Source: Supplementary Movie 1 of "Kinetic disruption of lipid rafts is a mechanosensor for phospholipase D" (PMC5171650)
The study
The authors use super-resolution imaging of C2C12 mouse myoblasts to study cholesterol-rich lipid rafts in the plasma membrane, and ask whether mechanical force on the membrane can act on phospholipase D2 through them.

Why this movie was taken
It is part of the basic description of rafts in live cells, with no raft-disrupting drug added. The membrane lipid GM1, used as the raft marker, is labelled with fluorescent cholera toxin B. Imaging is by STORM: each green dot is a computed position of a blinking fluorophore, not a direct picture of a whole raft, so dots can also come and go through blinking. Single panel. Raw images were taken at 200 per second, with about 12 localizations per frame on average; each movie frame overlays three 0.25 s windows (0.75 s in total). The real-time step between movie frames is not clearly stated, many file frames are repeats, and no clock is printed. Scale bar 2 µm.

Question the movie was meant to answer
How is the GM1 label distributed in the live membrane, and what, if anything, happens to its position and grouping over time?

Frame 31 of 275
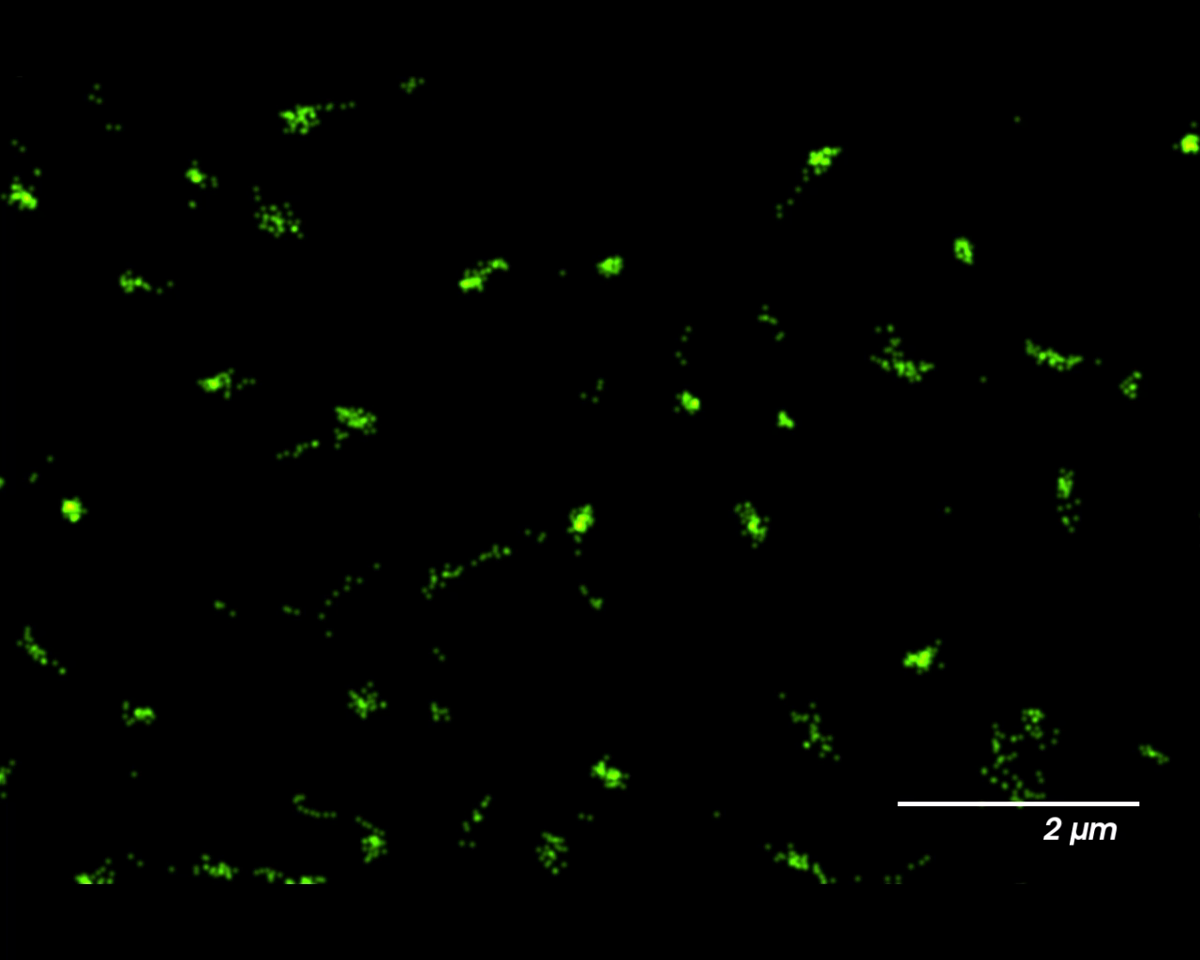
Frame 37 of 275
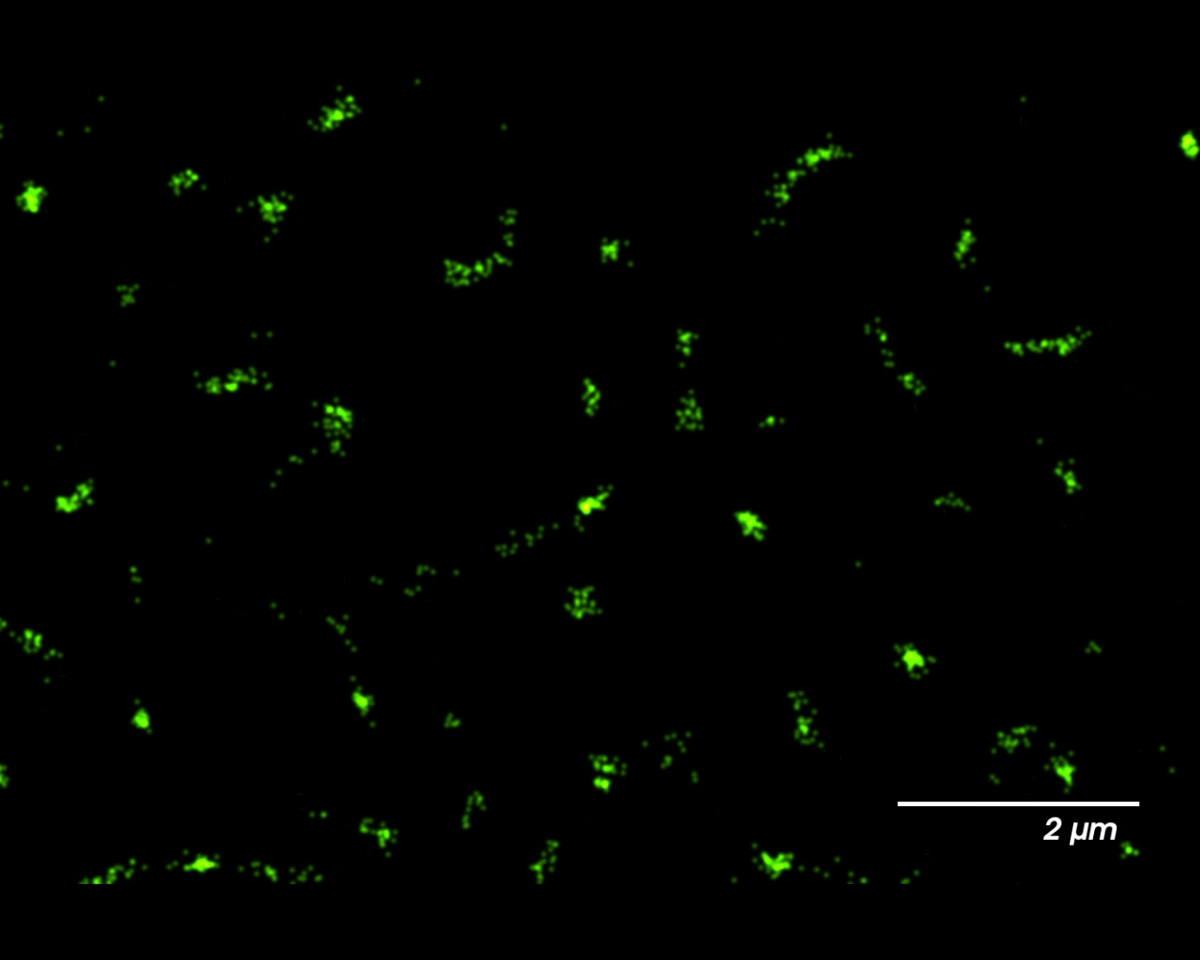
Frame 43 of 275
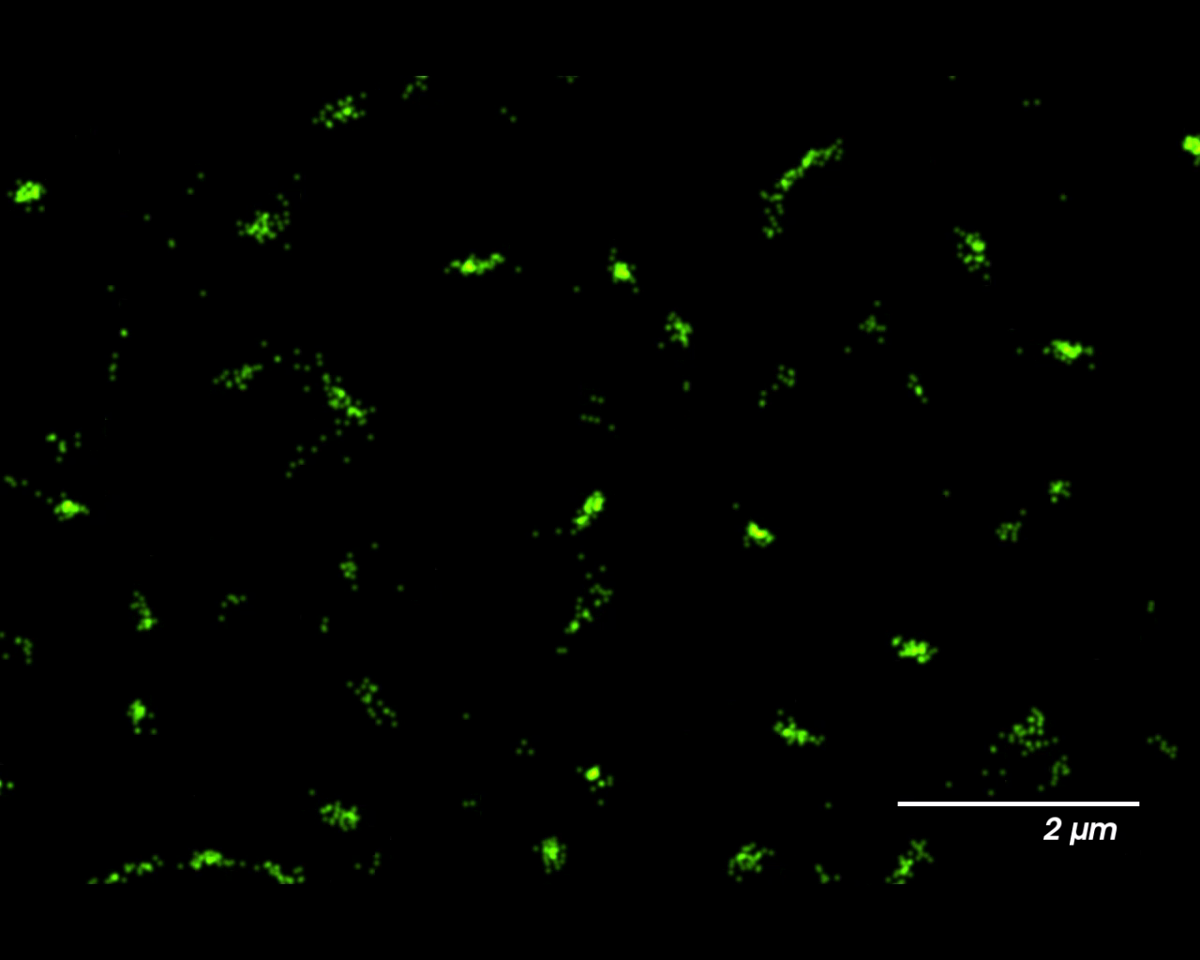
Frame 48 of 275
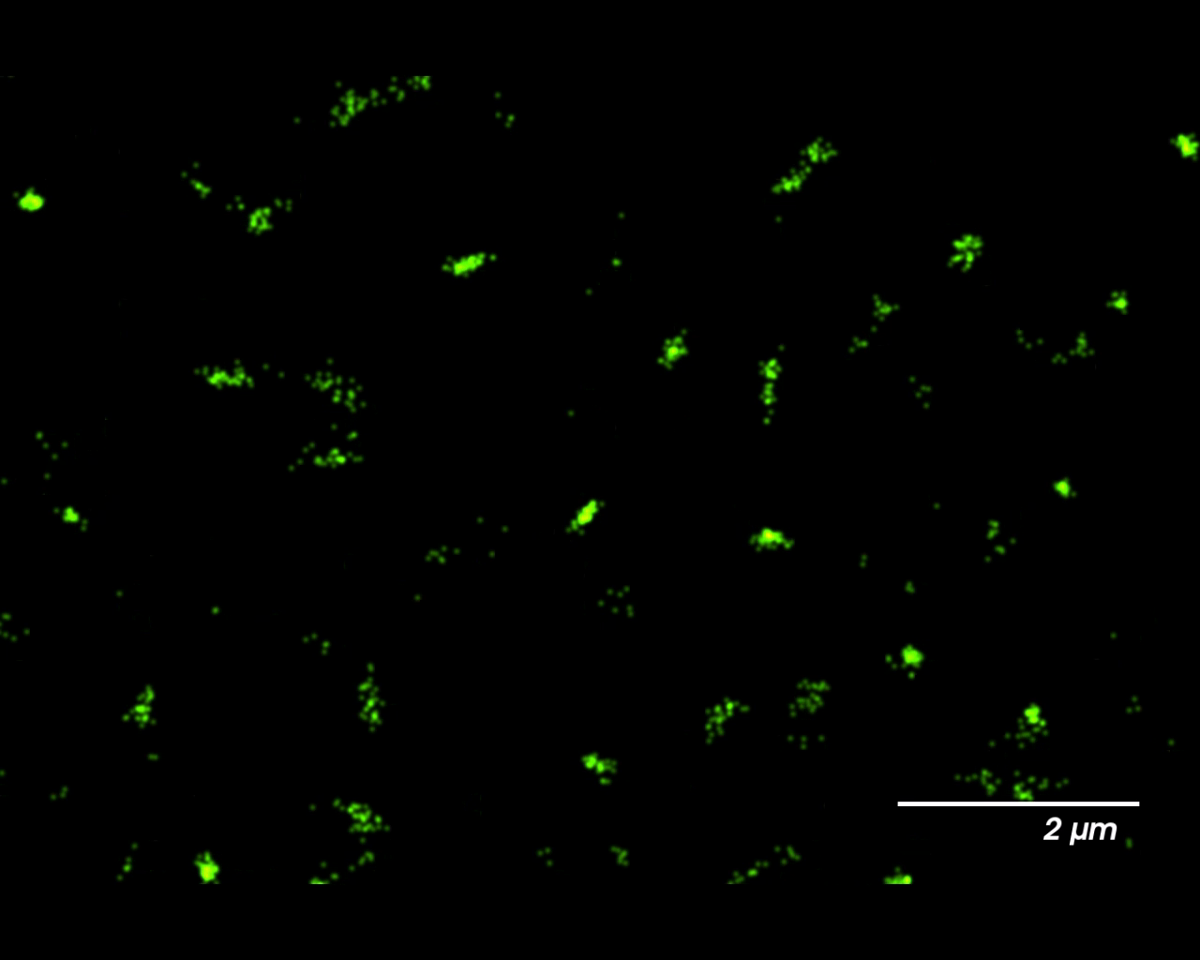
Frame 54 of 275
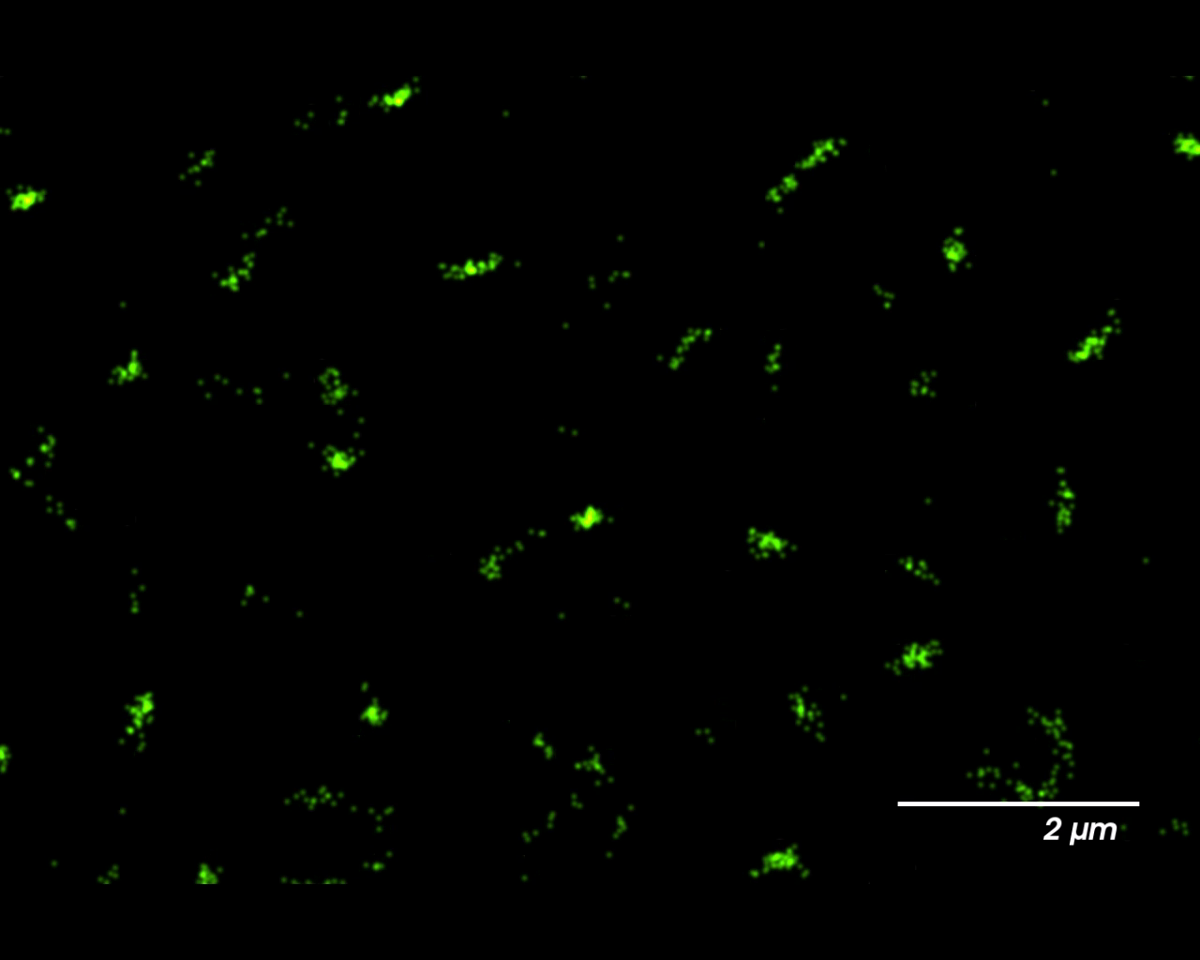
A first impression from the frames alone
A GM1 path at the upper right is redrawn after long gaps. Seen: a streak between nearly the same two ends appears in frames 31-54, again as an arc or line in 88-103, again in 125, and again in 196. Between these times the label is often one compact group near or between the ends. Note 6 judged this path short-lived because its lower end faded, but later images redraw much the same course. Inference: a freely diffusing domain would not be expected to repeat one curved route, so GM1 may follow a lasting feature such as a membrane fold, an actin-bounded corridor, or two fixed traps with frequent passage between them.

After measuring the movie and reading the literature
A patchy membrane lipid keeps reusing one place
In one living muscle precursor cell a membrane lipid keeps returning to the same micrometre-long strip, but along a course that shifts between visits, and the paper's own time-averaged figure already shows this strip and draws routes from it.

One strip in one cell was tested, and the test the first reader named went mostly against the stronger claim. He proposed that a single curved route is redrawn in frames 31-54, 88-103, 125 and 196. The first of these is tilted at 47° and the others at 15-21°, with the 31-54 interval (41-51°) outside all the others. Its course lies some 60-125 nm from the rest, when resampling the same dots moves it by only 9 nm. The other courses mostly fail to superimpose as well; only 88-103 and 196 come close. Drift is about 50 nm at most and cannot tilt a line.

What does stand is that the place is lasting. Streaks about 1.1 µm long appear at these frames with compact groups between, and the strip is already there in frames 1-28. Dots near each fitted course exceed random placement 3.6- to 14-fold in 30 of 30 comparisons, 29 of them at p<=0.04. That comparison is lenient, because any hub would pass it. Against rotated copies, a stricter test, the 31-54 course fails against the three intervals of the later streaks and the 125 course passes for three of four.

The ends of the strip also change. A lower limb is filled in 12 of 20 images in frames 31-85 and in 2 of 79 outside, while the right tail is nearly empty in 31-85 and busy before and after. The label is tighter in one image than in shuffled images and its centre is correlated between images. This fits a shifting crowd, but uneven photoswitching could contribute. Travel along the strip is untested.

The site is not special. In the main movie all elongated thirds agree within 30° at 13 of 22 patches, and 7 of 23 pass the rotation test, so many do not. In the one cholesterol-depleted movie the figures are 9 of 23 and 3 of 23, the latter at chance, although pooled orientation memory remains. One movie each cannot establish a drug effect.

Membrane folds, actin boundaries and traps remain equal candidates in kind, since nothing here marks membrane or actin. Topography alone can mimic clusters, and cholera toxin is confined by actin.

The source paper already has the finding. It reports preferred routes between corrals, and its Fig. 1d, a time average of this movie, shows this strip, traced as an oval hub with highways leading down and right. What is left is the timing of the two ends, one event at one hub with no clock.

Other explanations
None of the physical causes can be separated here: there is no membrane dye, actin marker or depth display.
1. Membrane topography (ridge, fold, filopodium), about 0.4. For: topography alone makes false clusters in live localization data (PMC11217499). Against: label shifts along the strip and its ends change.
2. Actin-bounded corridor, about 0.25. For: CTxB diffusion is confined by actin; actin fences confine channels. Against: no actin image; latrunculin left PLD2-CTxB FRET unchanged, in HEK cells and without testing routes.
3. Several near-fixed traps with label between, about 0.2. For: separate groups at 65, 71, 91, 193. Against: filled arcs at 37-47.
4. Moving tubule or carrier, about 0.1. For: the 31-54 arc is thin (FWHM 129 nm) and the course changes. Against: the place is held all movie.
5. Drift or vibration: unlikely. Field shifts are about 6 px (50 nm) or less, and four compact reference clusters keep 6-21 px spreads while the streak spans about 120 px. The authors themselves mention microscope vibration.
6. Unequal photoswitching or bleaching: signal falls from 2.4 to 0.8. This could contribute to the shifting centroid and cannot be excluded; it cannot explain the right tail regaining dots after 88.
7. Overlapping-emitter bridges: could fill gaps of a few hundred nm, not a 1 µm arc (inference).

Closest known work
Nearest: PMC5171650 (source, opened): same movie, same strip, preferred routes drawn between hubs. Left over: only the timing of the two ends and the failure of most courses to superimpose.
PMC3325267 (opened, passages): CTxB diffusion slowed by actin- and ATP-dependent barriers, by FRAP; no individual routes.
PMC5500227 (opened, passages): actin fences seen to confine Kv channels; not GM1.
PMC11217499 (opened, passages): membrane topography makes false clusters in live localization microscopy.
PMC10942622 (opened, passages): same laboratory, GM1 clusters later; no route analysis in the passages found.
PMC5057110 (search abstract only): short-lived cholesterol-dependent cages for CD93.

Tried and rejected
Needed tests that could not be run: order of filling within a window (dot hue carries no clear time code), molecule identity, membrane dye, actin marker, depth. Run: duplicates, drift, random-place and rotation nulls, bootstrap of course and tilt, limb counts, per-patch memory in both movies. My first draft said the later three courses agree and that mβCD patches keep their orientation like controls; the bootstrap and the rotation test narrowed both.

